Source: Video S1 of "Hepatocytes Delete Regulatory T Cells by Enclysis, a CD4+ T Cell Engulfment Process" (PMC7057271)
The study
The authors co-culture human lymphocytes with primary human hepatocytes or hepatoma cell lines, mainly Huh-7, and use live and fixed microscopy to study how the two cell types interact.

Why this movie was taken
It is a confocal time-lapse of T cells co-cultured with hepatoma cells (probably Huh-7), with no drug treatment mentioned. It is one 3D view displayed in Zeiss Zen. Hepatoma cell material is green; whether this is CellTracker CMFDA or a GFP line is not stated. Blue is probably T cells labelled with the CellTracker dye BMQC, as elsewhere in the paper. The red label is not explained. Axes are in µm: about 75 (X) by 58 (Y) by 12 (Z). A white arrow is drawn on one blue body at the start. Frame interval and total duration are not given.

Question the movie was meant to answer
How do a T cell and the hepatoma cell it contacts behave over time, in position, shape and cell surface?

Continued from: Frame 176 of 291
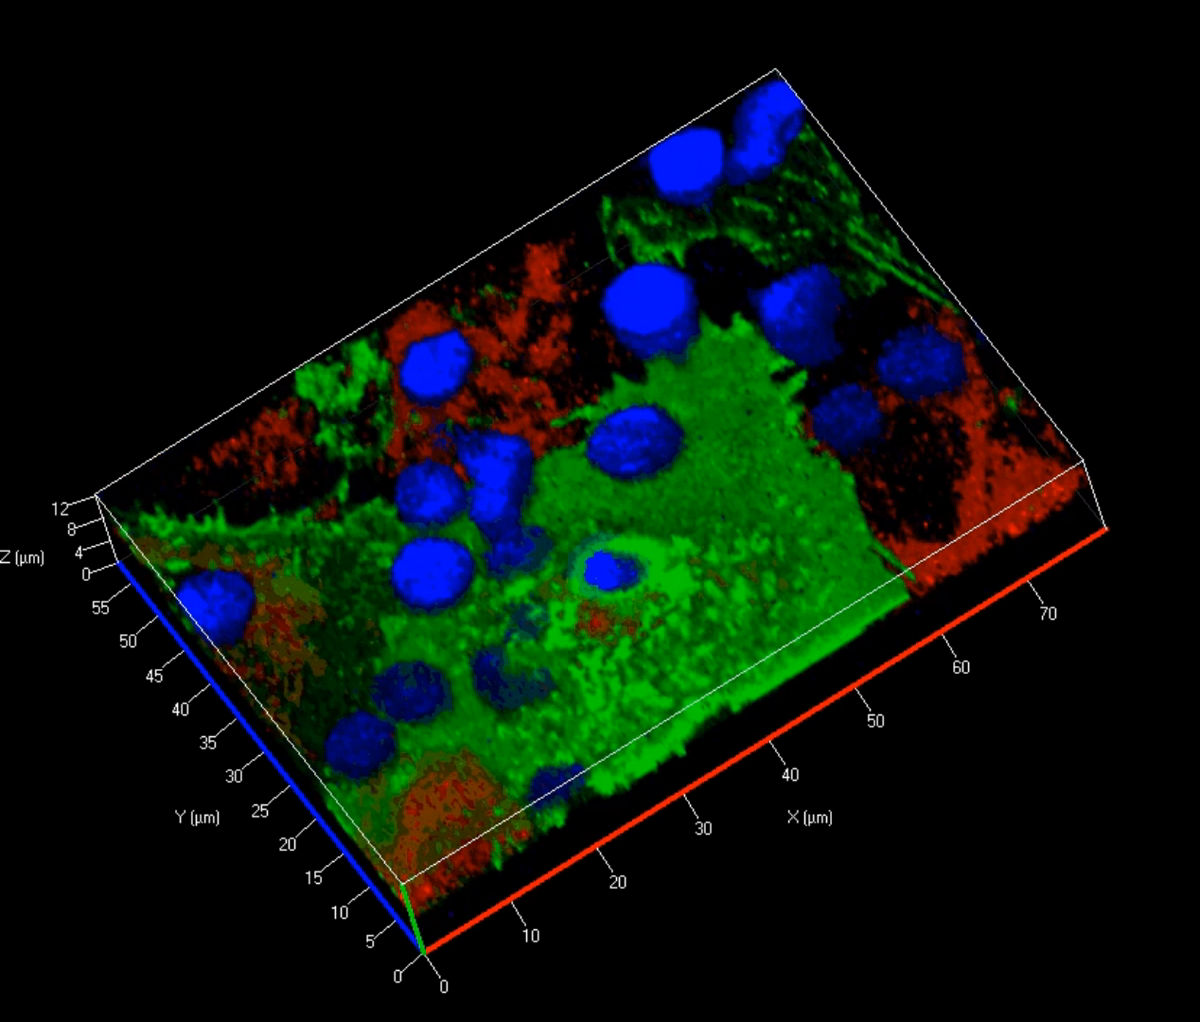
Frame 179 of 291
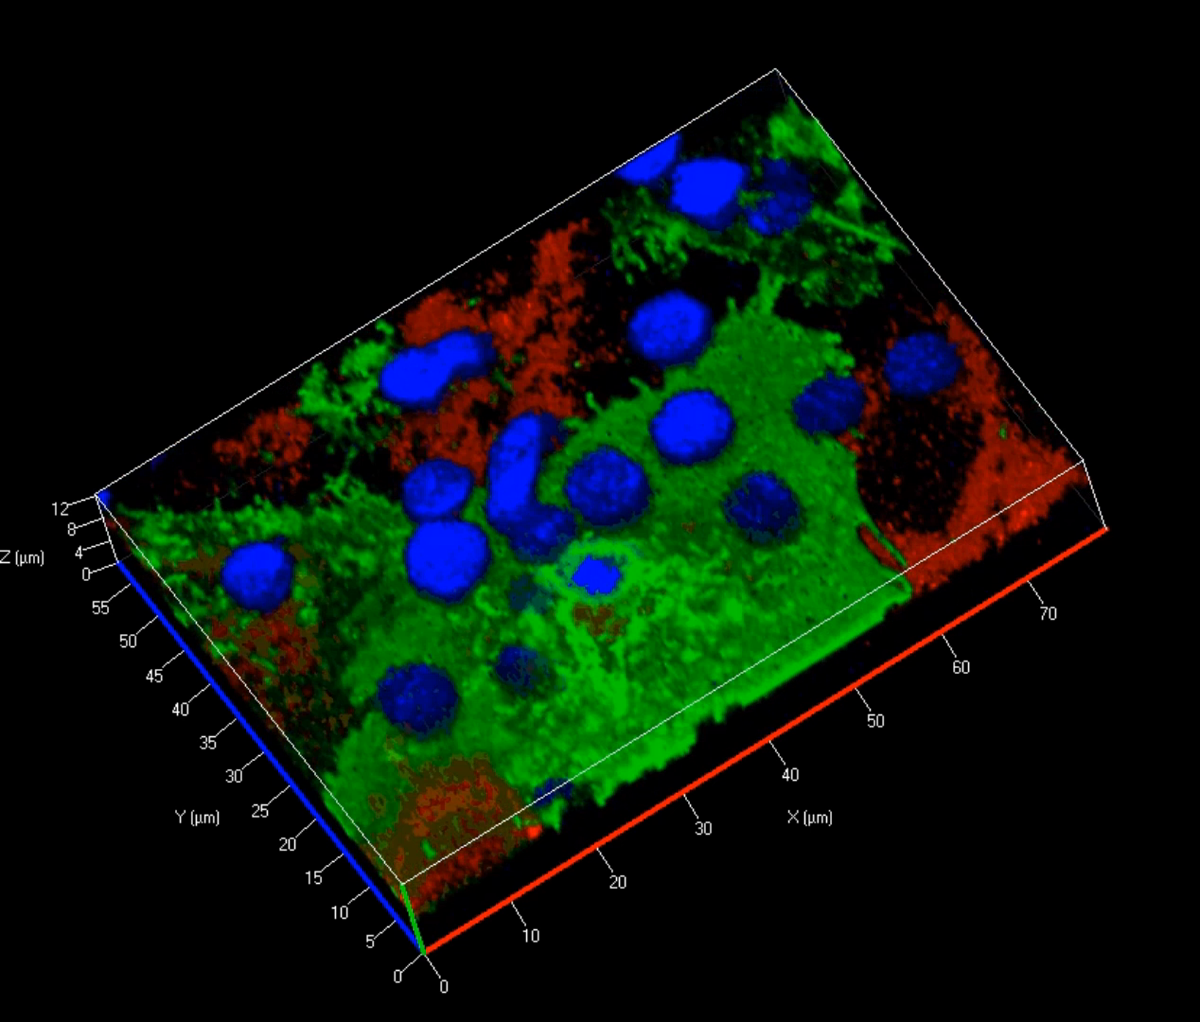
The hepatoma cell holds the contacted T cell in its pocket, with only slight further loss of exposed surface. The T cell patch has become ragged and about a sixth smaller, mainly because its dim shoulder has disappeared; the bright part is as large as before. A collar now surrounds it completely, and T cell dye shows through this collar on the far side, fitting a thin hepatoma layer over the T cell's shoulder. The T cell moved only about 1 µm, unlike in most earlier jumps, so it is probably becoming confined in a deep, actin-shaped cup. A companion cross-section supports this, showing a rounded T cell lined by hepatoma label on both flanks and beneath. Complete engulfment is not shown, because its top still meets the limit of the imaged volume.

Several T cells now overlap the hepatoma lobe, probably having crawled there, though the jump is too long to match each with its earlier position. None has a raised collar, so wrapping still looks selective. The dimmest has hepatoma label blended into its edge, perhaps because it sits lower or is partly covered. The lobe has also extended a longer projection toward the neighbouring hepatoma cell.

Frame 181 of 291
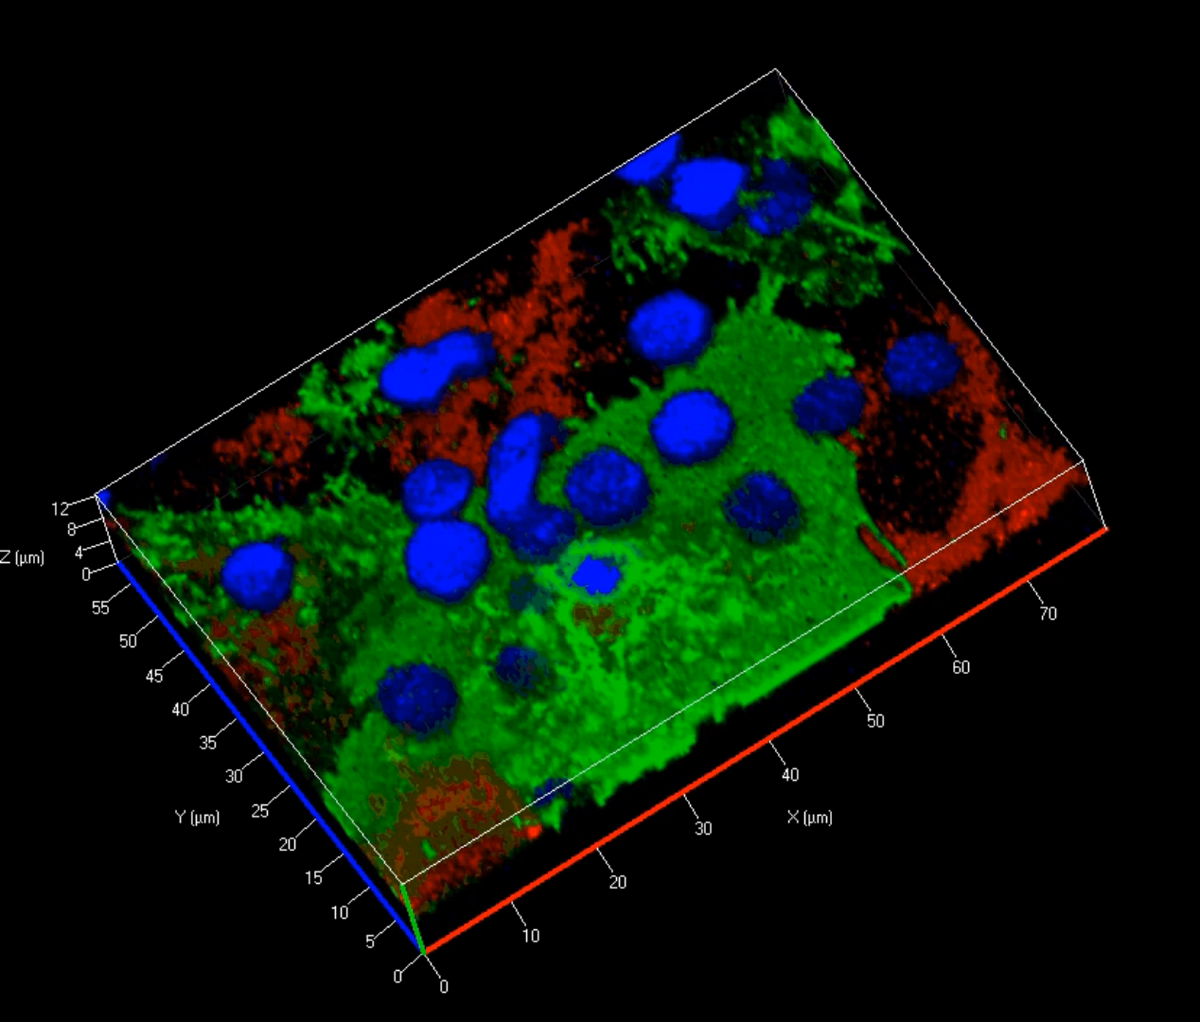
Neither the T cells nor the hepatoma cell visibly changes over this interval. The collar, the ragged exposed patch of the contacted T cell and the marginal spikes all match, so this is probably one held time point and not a stall in closure.

The held view does show something my last note passed over. Just beside the collar, a faint, rounded patch of T cell dye is blended with hepatoma label across its whole area, without the bright body that the uncovered T cells have. It could be another T cell lying beneath hepatoma membrane or cytoplasm, or a buried extension of the contacted T cell. I therefore leaned too heavily on missing collars when calling wrapping selective, since a T cell already covered, or one that has slipped under the hepatoma cell, might raise no collar.

Granular label lies against the collar's near side, perhaps organelles displaced by the T cell, but its identity is unknown.

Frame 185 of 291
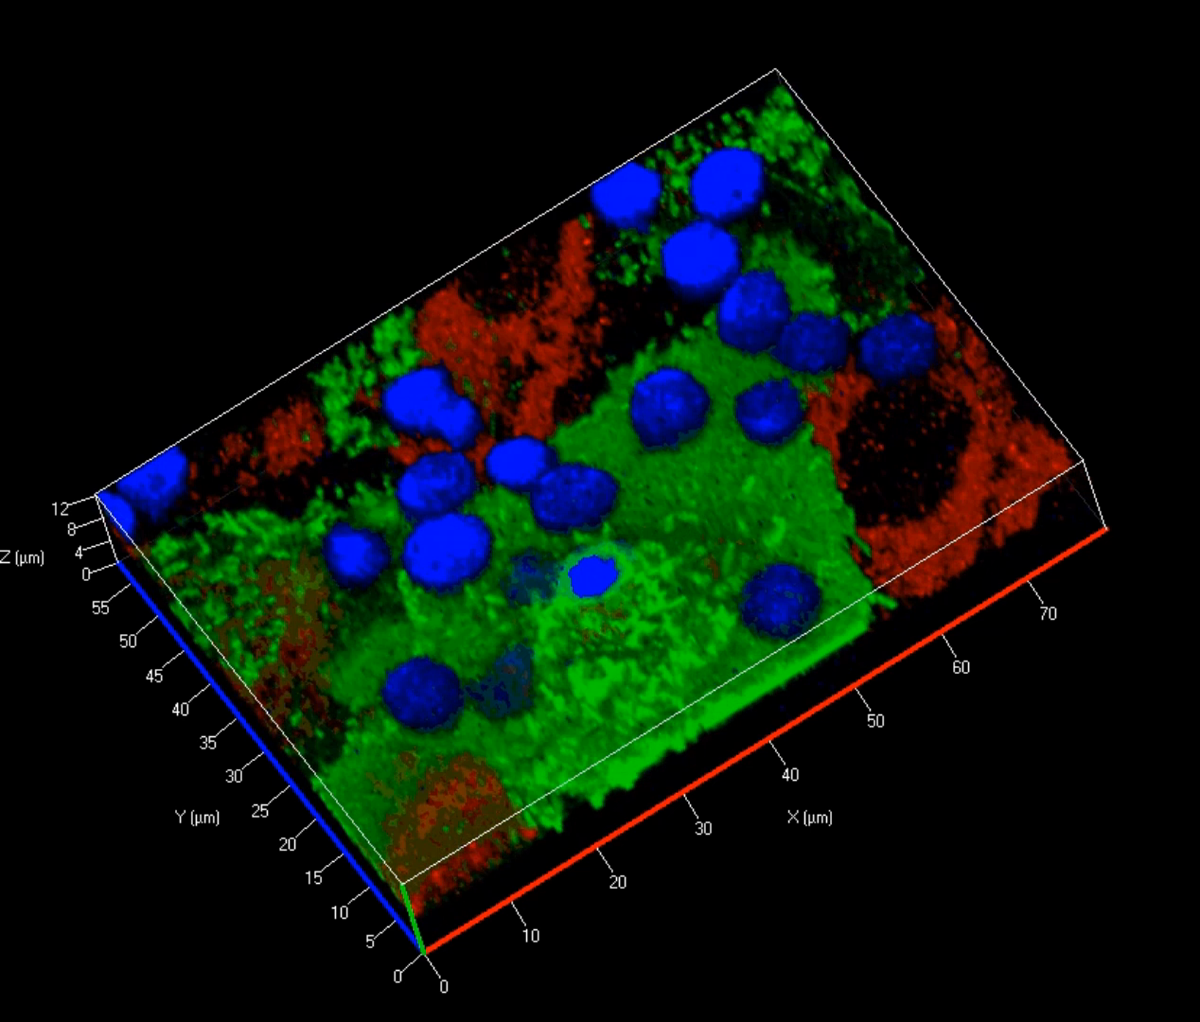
The hepatoma cell still holds the contacted T cell in a deep cup, but closure has not visibly advanced. The T cell has moved less than 1 µm, its exposed patch is slightly wider than before and smoother in outline, and its dye still shows through the surrounding hepatoma layer. The cell body beside it keeps the dense short ruffles it has carried for several time points, though their pattern has changed, so the surface probably keeps remodelling its actin while the cup persists. Confinement would explain the T cell's stillness, but a few uncovered T cells have also kept their places, so low displacement alone is weak evidence.

The faint T cell patch beside the cup persists under hepatoma label, and a second dim T cell nearby now looks larger, irregular and more blended with that label. Both may be partly covered, which further weakens my claim of selective wrapping, although they could be sliding beneath the hepatoma cell.

The hepatoma lobe has withdrawn its longer projection, while the other T cells have rearranged and the elongated one is no longer recognisable.

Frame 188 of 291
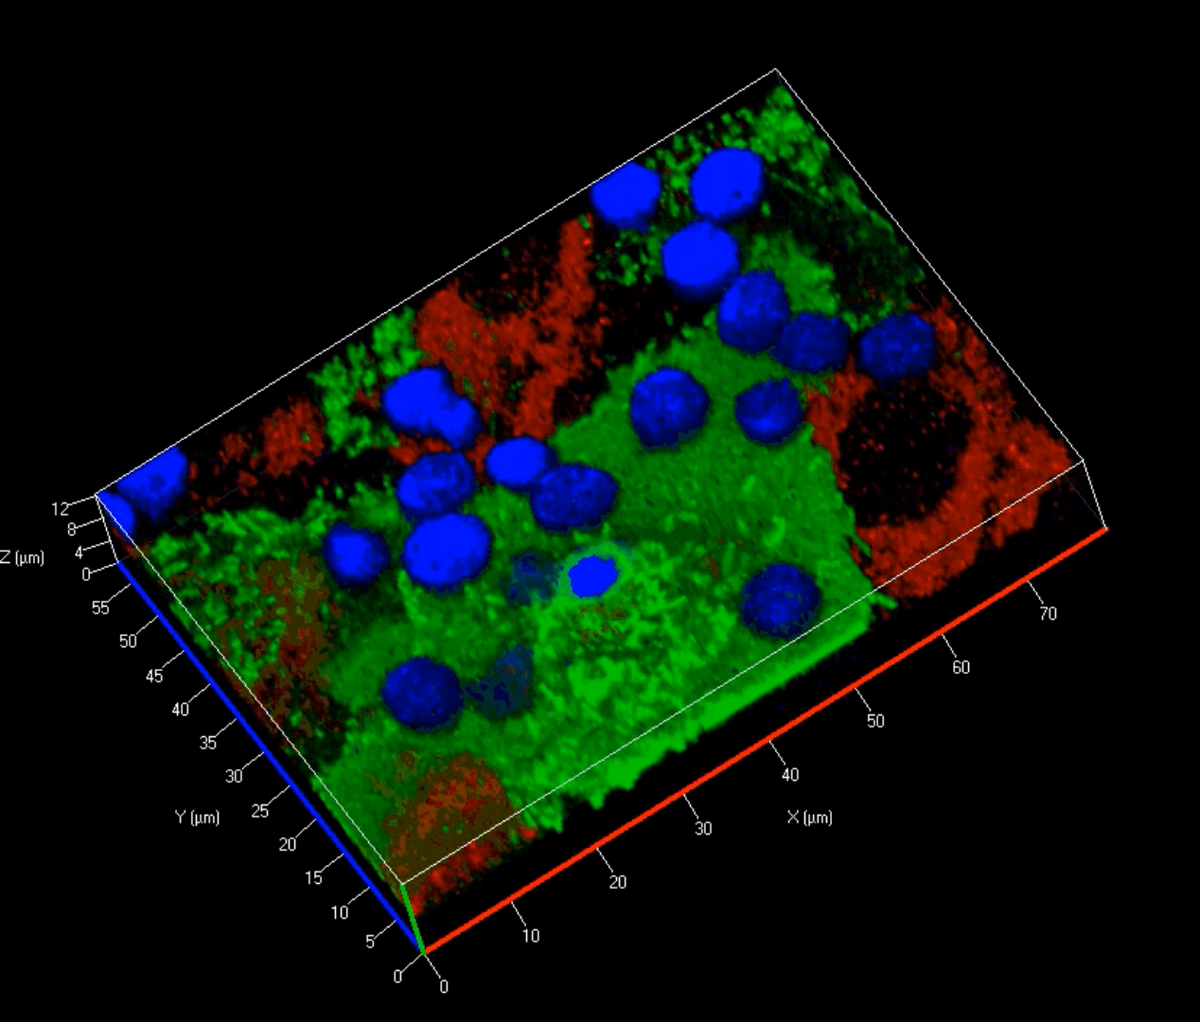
Neither the T cells nor the hepatoma cell visibly changes over this interval. The cup, the short ruffles and the neighbours' granules all match, so this is probably one held time point and not a pause in engulfment.

The held view does qualify my reading of the narrowing patch as a closing opening. The contacted T cell's patch is flat, bright and sharply edged, unlike the speckled, rounded tops of the T cells on the surrounding hepatoma sheet, so the upper limit of the imaged volume probably cuts through it. The patch may therefore be a slice through a covered T cell, shrinking as that cell sinks or rounds. T cell dye seen through hepatoma label beyond the patch still suggests that a thin hepatoma layer drapes over its shoulder.

The ruffles are densest on the cup's near side, while the hepatoma surface beyond its far side is smoother, so actin remodelling is probably uneven around the T cell.

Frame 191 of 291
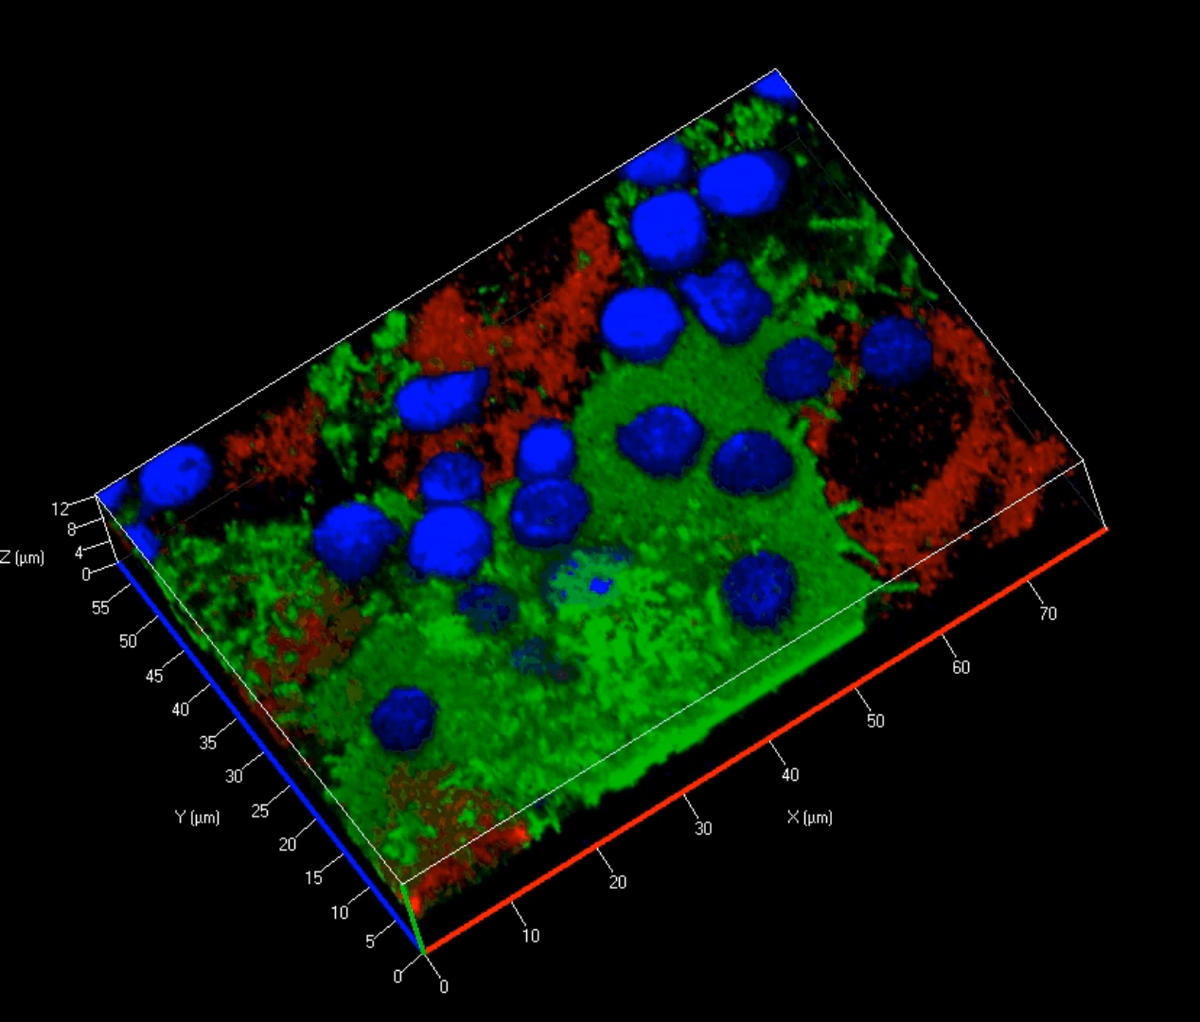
The hepatoma cell now covers nearly all of the contacted T cell. The exposed T cell patch has shrunk in one jump of about 10 minutes to a spot 1 to 2 µm wide, yet T cell dye blended with hepatoma label still fills a disc about one T cell wide. The T cell has therefore probably not shrunk or crawled away, but lies under a thin, patchy layer of hepatoma membrane or cytoplasm. This is the strongest sign yet of engulfment, probably by an actin-driven cup nearing closure. Sinking is an unlikely explanation: the hepatoma base keeps its height in the imaged volume, and a companion cross-section still shows the T cell standing in its lined pocket at about the same depth as before. A surface view of the same time point shows a closed dome, so any remaining gap is small, but that view depends on a brightness cutoff and sealing is not shown.

The T cell has barely moved, while many uncovered T cells have rearranged and some have become pointed or elongated, as migrating cells do. Two dim, partly veiled T cell patches also lie near it, apparently shifted from before, so they may be moving beneath the hepatoma surface, though their identities are uncertain.

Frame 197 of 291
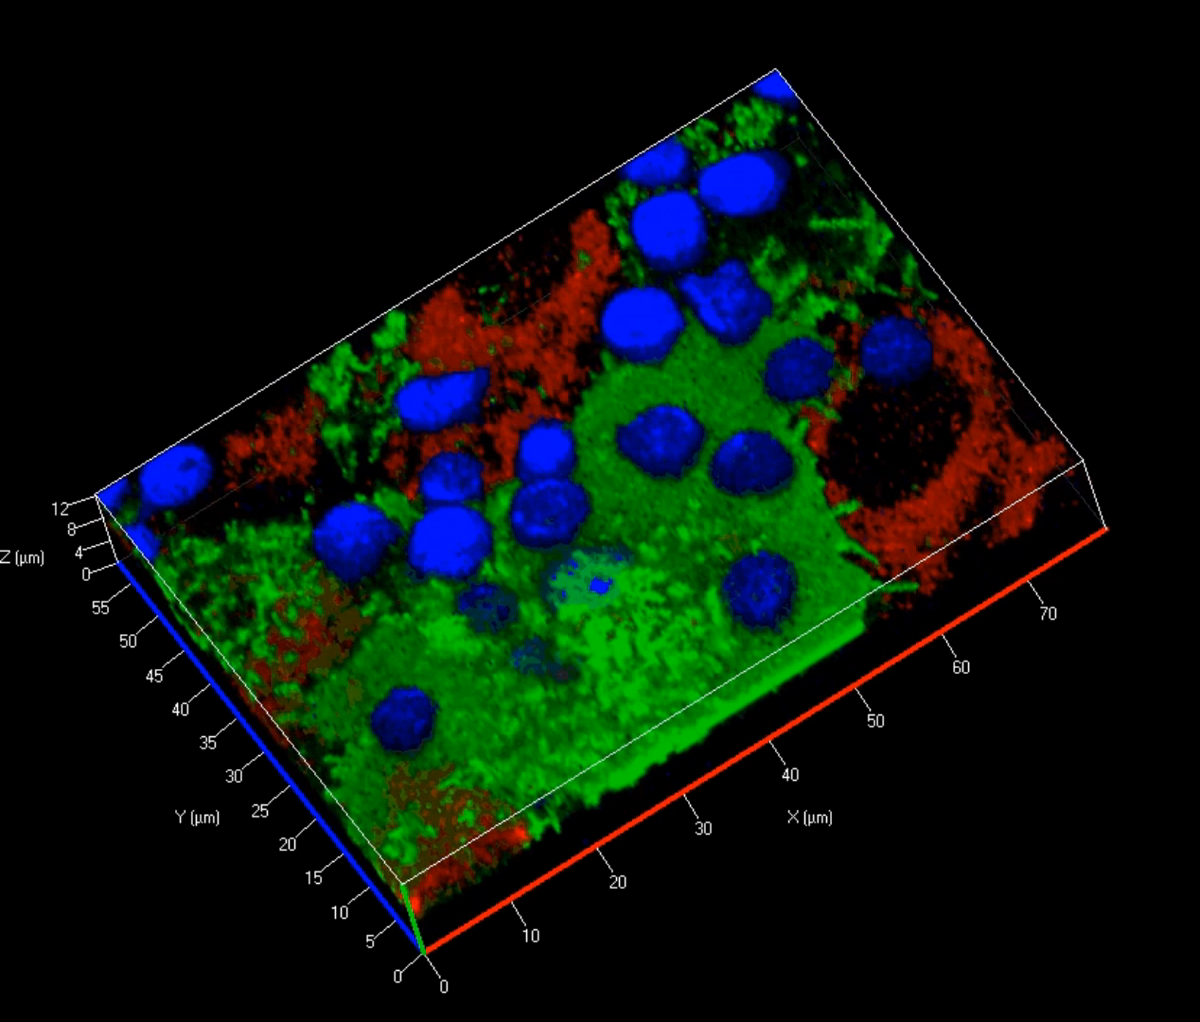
Neither the T cells nor the hepatoma cell visibly changes over this interval. The small exposed spot of the contacted T cell, the veiled disc around it, the pointed T cells on the hepatoma lobe and the neighbours' granules all match, so this is probably one held time point and not a stall just before closure.

The held view suggests that the hepatoma covering is uneven. Hepatoma label blends with T cell dye across the middle of the disc, while speckles of T cell dye show more plainly along its far edge, so the layer is probably thinner or incomplete there. The bright spot may therefore not be the only gap. Axial blur can also mix the two labels where the cells merely lie close together, so the veil alone does not prove cover. Near-complete wrapping remains the likelier reading, but sealing is not shown.

